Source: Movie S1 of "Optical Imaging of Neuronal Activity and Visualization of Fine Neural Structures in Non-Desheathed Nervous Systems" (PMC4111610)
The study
The authors bath-apply the voltage-sensitive dye RH795 to isolated nervous systems of crab, cricket and earthworm whose ganglion sheath has not been removed, and test it as a marker of neurons and as a reporter of their activity.

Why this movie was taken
It tests recording in the stomatogastric ganglion of the crab Cancer borealis, sheath intact. The cells belong to the pyloric circuit, a motor pattern generator: two pyloric dilator neurons (PD1, PD2) and the inferior cardiac neuron (IC). Left: fluorescence traces against time in seconds, single sweep, not averaged; PD1 and PD2 red, IC green. The vertical line marks the current moment. Right: grey photo of the ganglion with three coloured regions over the cell bodies, PD red and IC green. The colours are an overlay driven by the signal: more intense means more depolarised, darker means less. Playback is at half speed; the line stands at about 19.2 s in the first frame and 28.9 s in the last. No scale bar is visible.

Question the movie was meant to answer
Can signals be followed from individual cell bodies through the sheath without averaging, and how do the three compare over time?

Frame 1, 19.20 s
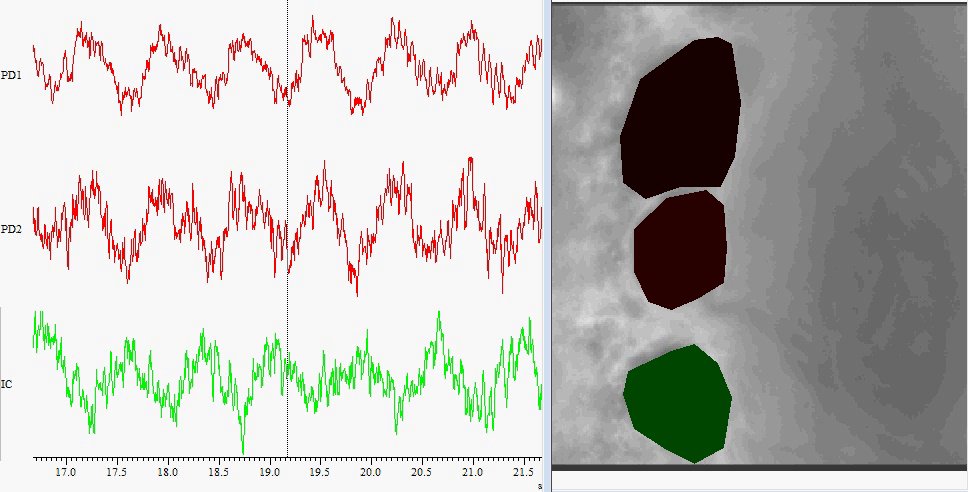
The stomatogastric ganglion's pyloric circuit is a central pattern generator that drives the rhythmic filtering movements of the crab's pylorus, and it can keep cycling after isolation. From other work, the two PD neurons are electrically coupled to each other and to the AB pacemaker neuron. Together they burst as one unit and inhibit follower neurons, and IC fires once it escapes that inhibition. RH795 in the membrane reports voltage at each cell body, where mainly the slow oscillation is expected because spikes arise in the axon and reach the soma attenuated. The test is whether this signal survives an intact sheath and a single sweep.

The circuit is rhythmically active: PD1 peaks about every 0.75-0.8 s (roughly 1.3 Hz), PD2 rises and falls with it, and IC swings largely in the opposite phase. At 19.2 s both PD neurons lie between bursts, near their most hyperpolarised point, so their regions are almost black. IC is still relatively depolarised, just past its peak near 19.05 s, and its region remains moderately intense. The PD traces climb right after the line, so the next pacemaker depolarisation is about to begin. The fast jitter, strongest in PD2 and IC, is probably mostly recording noise and cannot be read as spikes.

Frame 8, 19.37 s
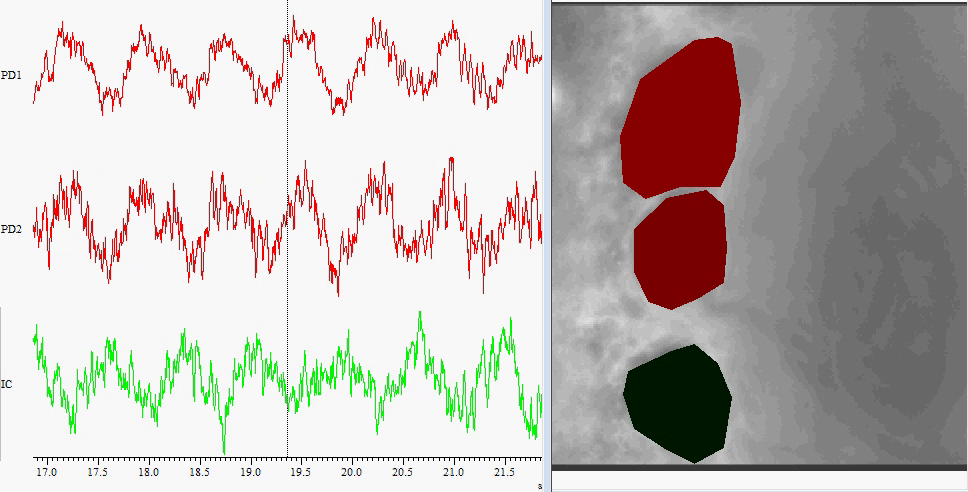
The pacemaker group has fired up its next slow wave, and IC has been pushed down as it rises. Both PD neurons stay hyperpolarised until about 19.25 s and then depolarise together: PD2 climbs in steps, while PD1 hesitates and then jumps to near its plateau by 19.37 s. Their electrical coupling, with AB, probably explains the shared upstroke, and voltage-gated inward currents probably make it steep. The small difference in their paths is within the single-sweep noise, so it does not show that one leads.

IC holds its level until about 19.25 s, then falls to a trough as the PDs rise. Known inhibition from PD (acetylcholine) and AB (glutamate) onto IC would produce this. IC is already falling before PD1's steep jump, which would fit graded transmitter release or unseen AB input, though noise limits that timing. A brightness change common to all regions cannot make IC fall while the PDs rise, so IC's region carries its own voltage signal through the sheath. Smaller shared fluctuations could still ride on all three.

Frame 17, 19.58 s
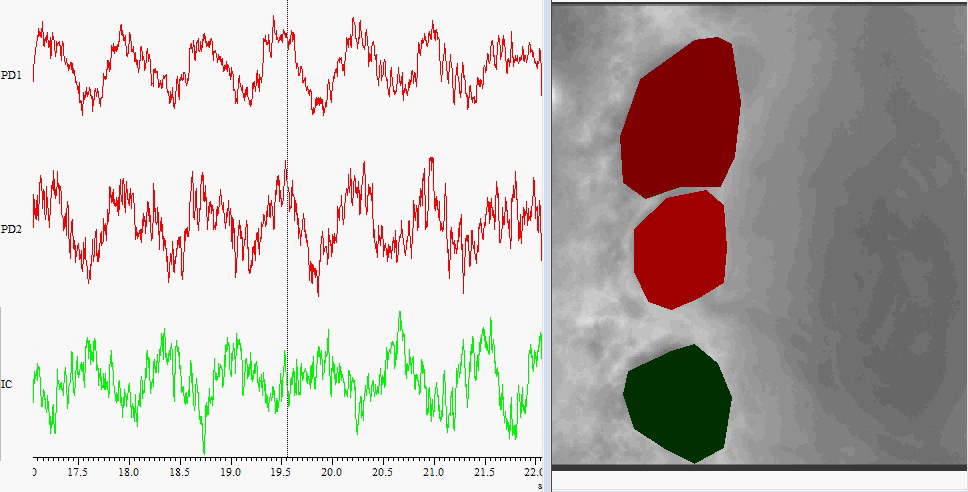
The pacemaker group is holding its depolarised plateau, the phase in which PD neurons normally fire their bursts. PD1 stays near its maximum throughout, and PD2 drifts up to a peak near 19.55 s. In other work, calcium and persistent sodium currents sustain this plateau until calcium-activated potassium current builds up and helps end it. PD1's dimming at 19.58 s is no larger than its jitter and does not mark the end of the burst. Individual spikes cannot be identified.

IC stays mostly low, as expected while PD and AB inhibit it, but its trough is shallow and it drifts slightly upward from 19.37 s. Fading inhibition or its own rebound currents could begin such a recovery, though the drift is close to the noise. IC's brief jump at 19.54 s reverses at once and coincides with upward flicks in both PDs, so it is probably noise, perhaps shared across regions, rather than an IC spike.

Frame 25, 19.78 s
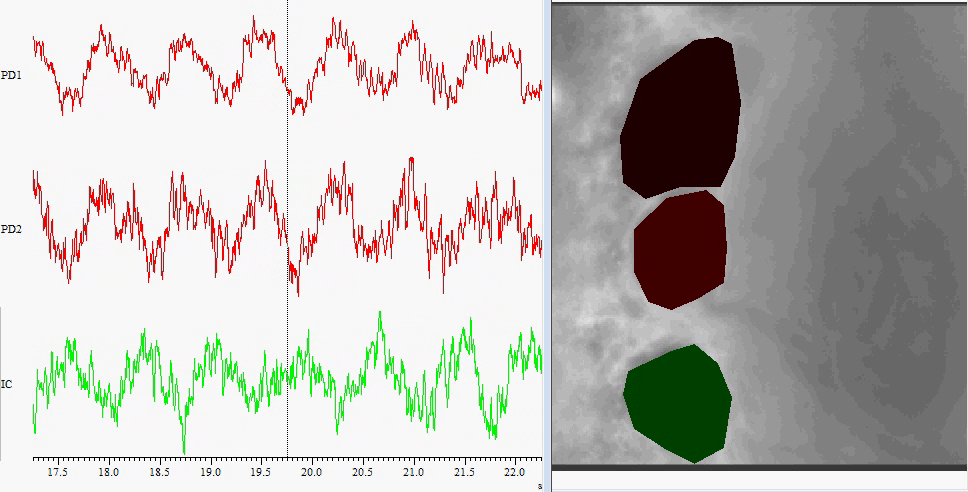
The pacemaker group's plateau collapses and both PD neurons repolarise together, which normally ends their burst. PD1 is back at full depolarisation at 19.61 s, so its dimming at 19.58 s was indeed jitter. It then drops sharply by 19.66 s and declines more slowly to near its trough by 19.78 s, while PD2 falls less evenly and has further to go. Calcium-activated potassium current, known to build up during such bursts, probably drives the collapse. Electrical coupling would keep the cells together, and PD2's apparent lag is within its noise. Inhibition from the unrecorded LP neuron, the known feedback onto PD, could deepen the hyperpolarisation later.

IC stays low through 19.70 s and is modestly more depolarised at 19.75-19.78 s, on its way to a peak near 19.95 s. It passes its mid-level only about 0.04 s after PD1 passes its own. That fits release from PD and AB inhibition as the pacemaker repolarises, but the gap is too small in this noise to show that transmitter effects outlast the PD plateau.

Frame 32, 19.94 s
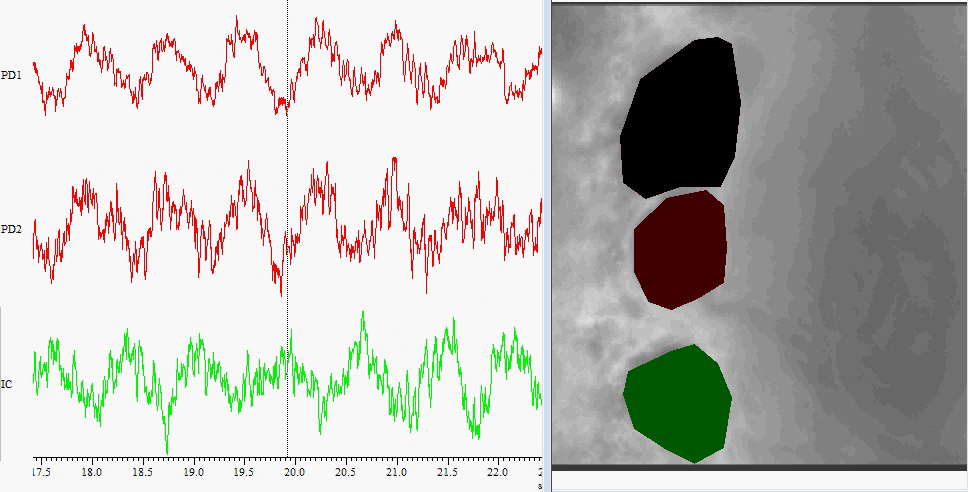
The pacemaker group sits in its interburst trough, while IC takes its turn to depolarise. PD1 stays near its minimum with only small fluctuations from about 19.8 s to 19.94 s, the counterpart of its low phase near 19.15 s, so one cycle of roughly 0.7 s has passed. Lingering potassium current and probable LP inhibition could hold it there, while calcium clearance and slowly activating h-current would prepare the next upstroke.

PD2 falls further, to its minimum near 19.86 s, then is partly recovered by 19.94 s while PD1 is still at its floor. Strong coupling makes independent depolarisation unlikely, so the mismatch is probably noise in PD2's less steady signal, and does not show that PD2 leads.

IC rises from 19.82 s to a modest peak at about 19.95 s, the expected antiphase to the PDs. Relief from PD and AB inhibition, helped by rebound currents, probably drives this. The peak is low just when both PD troughs are deeper than the previous ones, so a small brightness dip shared by all three regions would explain it as well as a weaker IC burst would.

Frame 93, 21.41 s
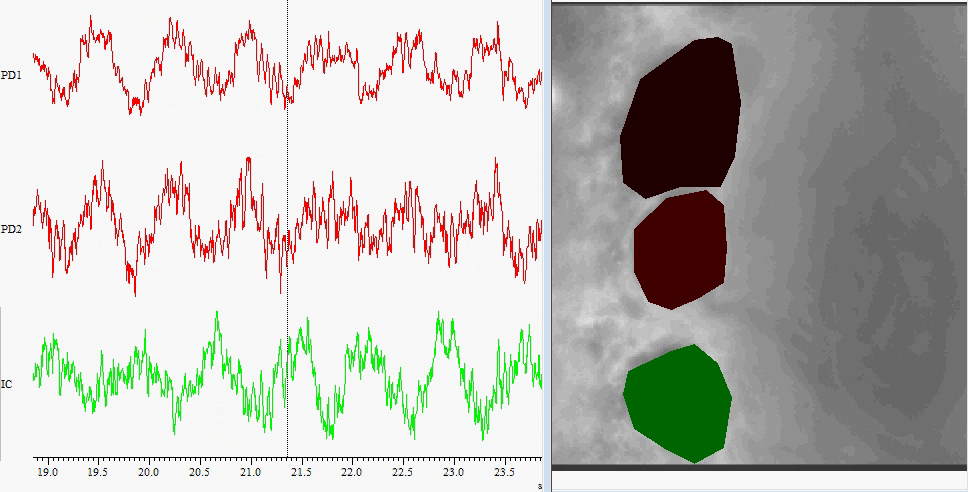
The pyloric circuit has run two more cycles and returned to nearly the same phase: by 21.36 s on the trace clock, PD1 is back at its floor and IC is entering its depolarised phase. PD1 peaks near 20.25 and 20.95 s, and its troughs at about 19.86, 20.67 and 21.36 s put the mean period at 0.75 s, so the pacemaker has neither slowed nor weakened noticeably.

PD2 rises with PD1 in both bursts, as coupled cells should, and IC is low around each PD peak. IC's sharp tip near 20.65 s coincides with small upward flicks in both PDs and is probably partly shared noise. Apart from that tip, IC declines through its mid-level at about 20.85 s, just as both PDs climb through theirs at about 20.8 s, so inhibition from PD and AB could account for the decline.

Recovery looks unequal. IC regains mid-level within about 0.03 s of PD1's fall in the first cycle, but about 0.12 s after it in the second, near 21.24 s. Inhibition outlasting the PD plateau could delay it, but a dip shared by the regions would also make PD1 seem to fall early and IC to recover late.

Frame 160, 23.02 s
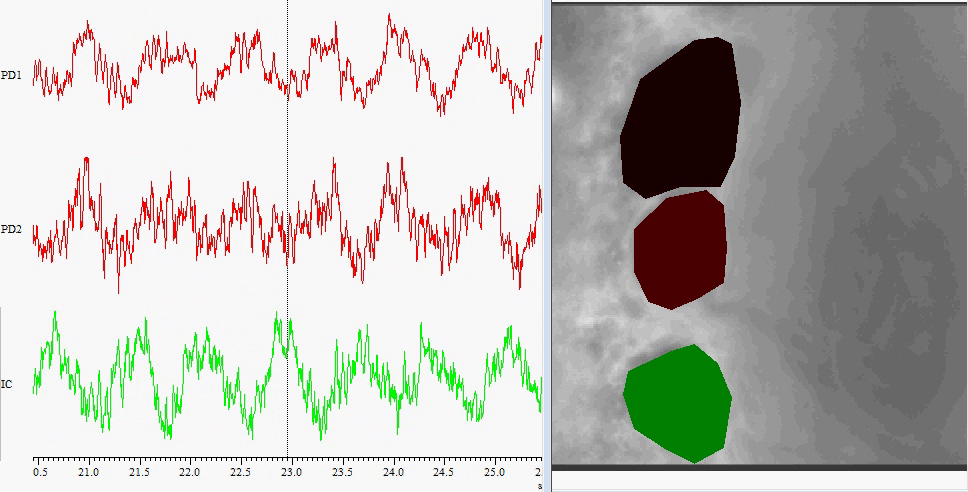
The pacemaker group has completed two more cycles and is again between bursts, with PD1 near its floor and IC depolarised. PD1's troughs near 21.36, 22.16 and 22.97 s give intervals of about 0.8 s, no convincing change given the broad, noisy troughs.

Both PD swings are smaller than in the two cycles before, PD1's by about a quarter and PD2's by about half, but PD2 still rises and falls with PD1 and has not dropped out of rhythm. Yet IC falls to its deepest troughs so far, near 21.8 and 22.6 s. Weaker PD bursts should, if anything, inhibit IC less. A downward shift shared by all three regions during these bursts would flatten the PD peaks and deepen the IC troughs together, so shared recording fluctuation explains the pattern better than a weakened pacemaker.

In the second cycle, IC falls as PD1 rises, stays low through the plateau, then regains mid-level near 22.75 s, within about 0.02 s of PD1's fall, and peaks about 0.15 s later. This fits release from inhibition that follows the pacemaker closely, perhaps boosted by rebound currents. IC's intermediate level at 23.02 s is a brief dip between two high points, probably noise rather than the end of its active phase.

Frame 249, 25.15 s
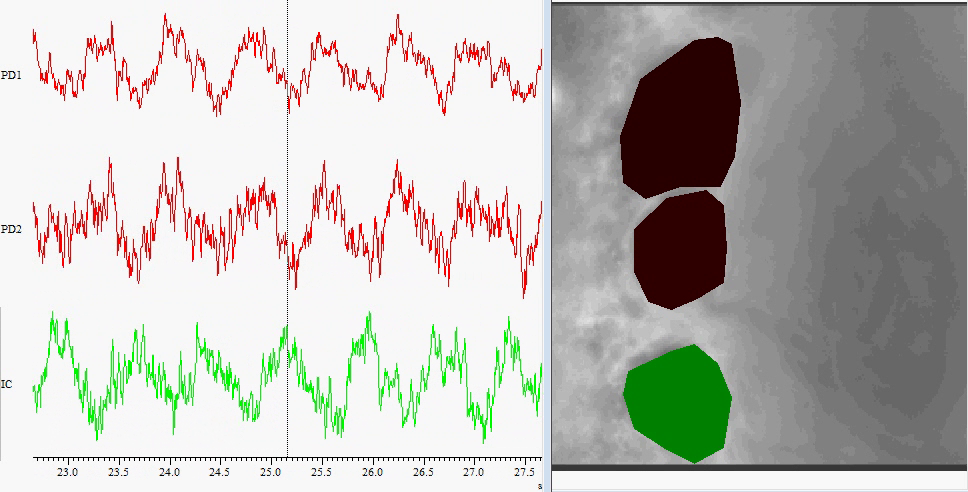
The pyloric circuit has completed three more cycles and is again between bursts, with both PD neurons near their floor and IC near its peak. PD1's troughs near 23.7, 24.45 and 25.2 s give a period of about 0.75 s, so the pacemaker is holding its rhythm without visible decline.

PD2 again has large depolarisations near 23.4, 24.0 and 24.9 s, shared with PD1. The recovery of both cells' swings together shows no lasting loss of dye signal at PD2.

IC bottoms out during each PD burst, but its trough is only about half as deep near 24.0 s, under the tallest PD burst of the three, as near 23.3 s, under the smallest. Stronger PD release should do the reverse, so an upward fluctuation shared by the regions near 24.0 s is the simpler explanation. IC regains mid-level almost exactly as PD1 falls near 24.2 s and about 0.1 s earlier than PD1 near 24.95 s. Graded transmitter release, falling with PD and AB voltage, could give such prompt recovery, and prolonged inhibition is not evident. IC's decline from its 24.3 s peak begins while PD1 is low, but it crosses mid-level less than 0.1 s before PD1 does, too close to demand a separate inhibitory input.

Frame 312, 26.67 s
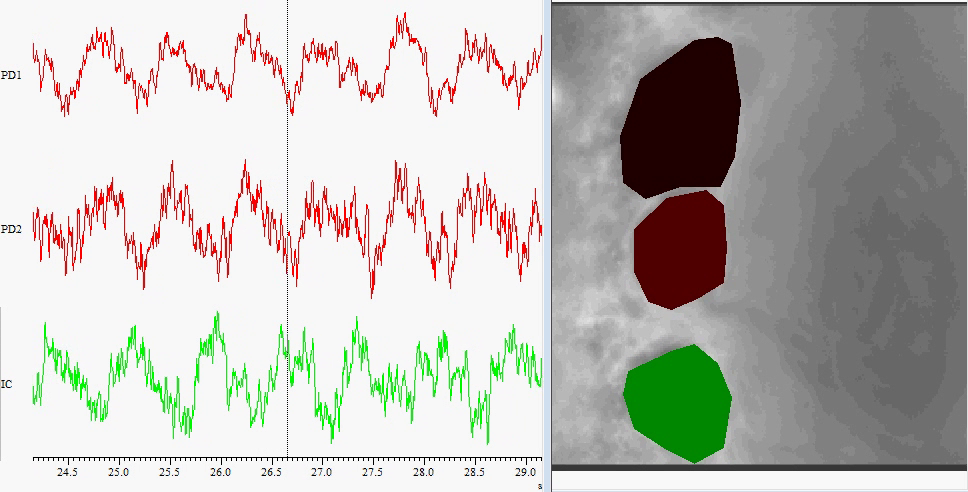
The pyloric circuit has completed two more cycles and is back between PD bursts, with PD1 near its floor and IC depolarised. PD1's troughs near 25.2, 26.0 and 26.7 s average about 0.75 s. The two intervals look unequal, but the middle trough is broad and PD2's troughs are more evenly spaced, so a real change in rhythm is not shown.

In the second cycle, IC drops from its 25.97 s peak to mid-level by about 26.06 s, only about 0.05 s before both PDs climb through theirs, and PD1 dips to its lowest value while IC is falling. Early graded release as the pacemaker begins to depolarise could start IC's fall, but a brief dip shared by the regions would give the same small lead.

Recovery timing varies slightly: IC regains mid-level about 0.07 s after PD1's fall near 25.7 s, but about 0.03 s before it near 26.5 s. Differences this small lie within the noise, so they do not show a change in how inhibition ends; both recoveries follow the pacemaker's repolarisation closely. The alternation remains readable at all three regions through the sheath, without averaging.

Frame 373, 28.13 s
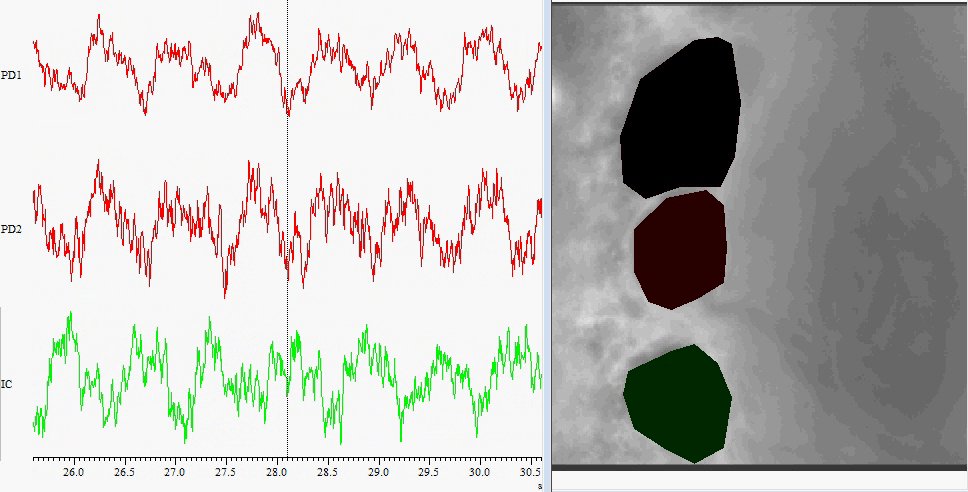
The pyloric circuit has completed two more cycles and is again between PD bursts, with both PD neurons near their floor. PD1's troughs near 26.7, 27.5 and 28.1 s average about 0.73 s. The middle trough is broad, so no real speeding up is shown.

The pacemaker group's second burst is PD1's largest here, peaking near 27.8 s with PD2, yet IC's trough is only about a third as deep as near 27.1 s, during the weakest PD1 burst. Earlier cycles showed the same pairing of tall PD bursts with shallow IC troughs. Graded inhibition predicts the opposite, whereas a fluctuation shared by all three regions, upward near 27.8 s and downward near 27.0 s, produces exactly this. The apparent differences in burst strength are therefore probably not changes in the neurons.

IC slides from its 27.35 s peak to mid-level by about 27.5 s while both PDs are at their floor. All three being low together again suggests a shared dip, although outward currents in IC or inhibition from an unrecorded neuron such as PY or VD remain possible. IC's low level at 28.1 s is brief, coincides with PD1's sharpest minimum, and reverses by 28.2 s, so it does not mark the end of IC's active phase.

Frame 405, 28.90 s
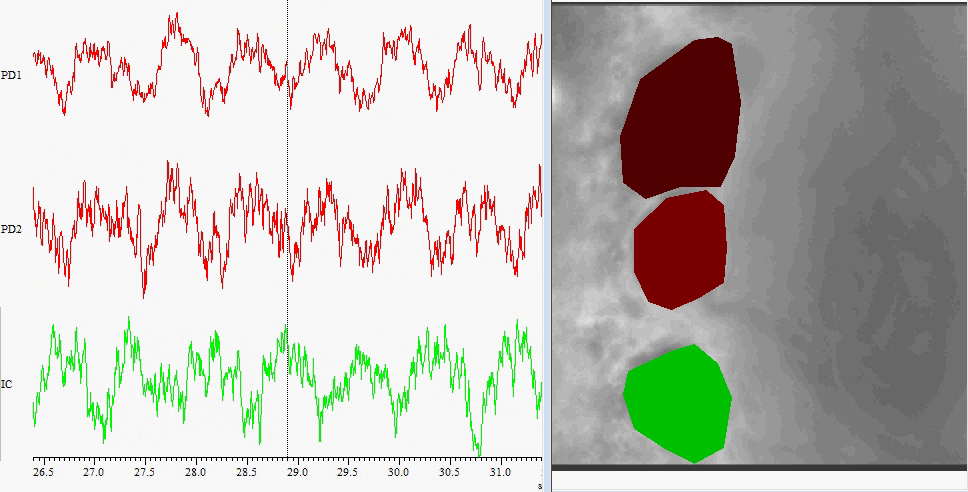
The pacemaker group has produced one more slow wave and is now repolarising, while IC has already escaped to a depolarised peak. Both PD neurons climb from about 28.3 s to a shared plateau by 28.4 s and hold it to roughly 28.65 s. PD2's separate dip near 28.27 s, while PD1 is already rising, is probably noise given their coupling. PD1's troughs near 28.1 and 28.9 s are about 0.8 s apart, within the earlier spread.

IC falls as the PDs rise and is deepest during their plateau. It climbs from about 28.65 s as PD1 declines, regains mid-level within about 0.05 s of PD1's fall, and peaks near 28.87 s. This again fits graded release from inhibition, perhaps helped by rebound currents. IC's trough is deeper than near 27.8 s although this PD1 burst is only about half as tall, the same inverse pairing as in earlier cycles and again best explained by a fluctuation shared between the regions.

After nearly ten seconds, the rhythm and rough antiphase remain readable in single sweeps through the sheath; individual spikes do not.

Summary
The pyloric circuit is a motor rhythm generator. In other work, the two PD neurons are electrically coupled to each other and to the AB pacemaker, and this group inhibits followers such as IC (PMC5350244). Here RH795 reports 13 slow waves in PD1 between 19.2 and 28.9 s, averaging 0.75 s each, with no clear slowing or weakening.

In the first full cycle, both PD neurons depolarise steeply from about 19.25 s while IC falls. They hold a plateau until about 19.6 s, then repolarise to a trough by about 19.8-19.9 s, and IC peaks modestly near 19.95 s. Inward currents, calcium-activated potassium current and graded inhibition probably shape this sequence, but none was tested. Both PD swings shrink between about 21.4 and 23.0 s, PD2's to about half, while IC's troughs deepen; they are tall near 24.0 and 27.8 s, where IC's troughs are shallow. This inverse pairing holds through the movie and points to fluctuations common to all three regions rather than to changing neurons. IC keeps its antiphase throughout, and is again near a peak at 28.9 s as the PDs repolarise.

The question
Largely yes for the slow rhythm. Slow voltage oscillations can be followed from the three regions in single sweeps through the sheath, PD1 being clearest and PD2 noisiest. The PDs depolarise together with no measurable lag, and IC alternates with them. On average IC passes mid-level within about 0.02 s of PD1 passing it the other way, both falling and recovering.

The antiphase shows that IC's signal is not merely a shared brightness change. However, a shared fluctuation is added to all three traces and distorts single-cycle heights and timings. PD1 and PD2 lie side by side, so coupling and scattered light would look alike. Spikes cannot be identified, small timing differences in one cycle are unreliable, and cell identities rest on the authors' labels.

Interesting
1. The rhythm is steadier than any single trace suggests. Cycle by cycle, larger PD1 swings go with smaller IC swings (correlation about -0.9), but PD1 minus IC varies in height by only about 5%, against 17-20% for each alone, and its period varies by about 0.02 s. A common signal, from the light source, movement or scattered fluorescence, would cancel this way. High confidence in a shared component, moderate that it is not neuronal. Record an unstained or cell-free region simultaneously, subtract it, and compare with intracellular PD and IC.

2. IC's fall and recovery follow the pacemaker with no average delay, although single cycles differ by up to about 0.1 s. Graded inhibition from PD and AB could set both, with no need here for prolonged inhibition or for the known inputs to IC from PY and VD (PMC5350244). Moderate confidence, since the shared fluctuation produces much of the scatter. Record IC with PD intracellularly, then silence VD or block glutamatergic inhibition with picrotoxin.

3. PD1 and PD2 slow waves are nearly identical in time (correlation about 0.94 after smoothing, at zero lag). Coupling predicts this, but light scattered between adjacent cell bodies or the shared fluctuation could add to it. Low confidence in how much is coupling. Compare both optical traces with electrodes in both cells while current is injected into one.

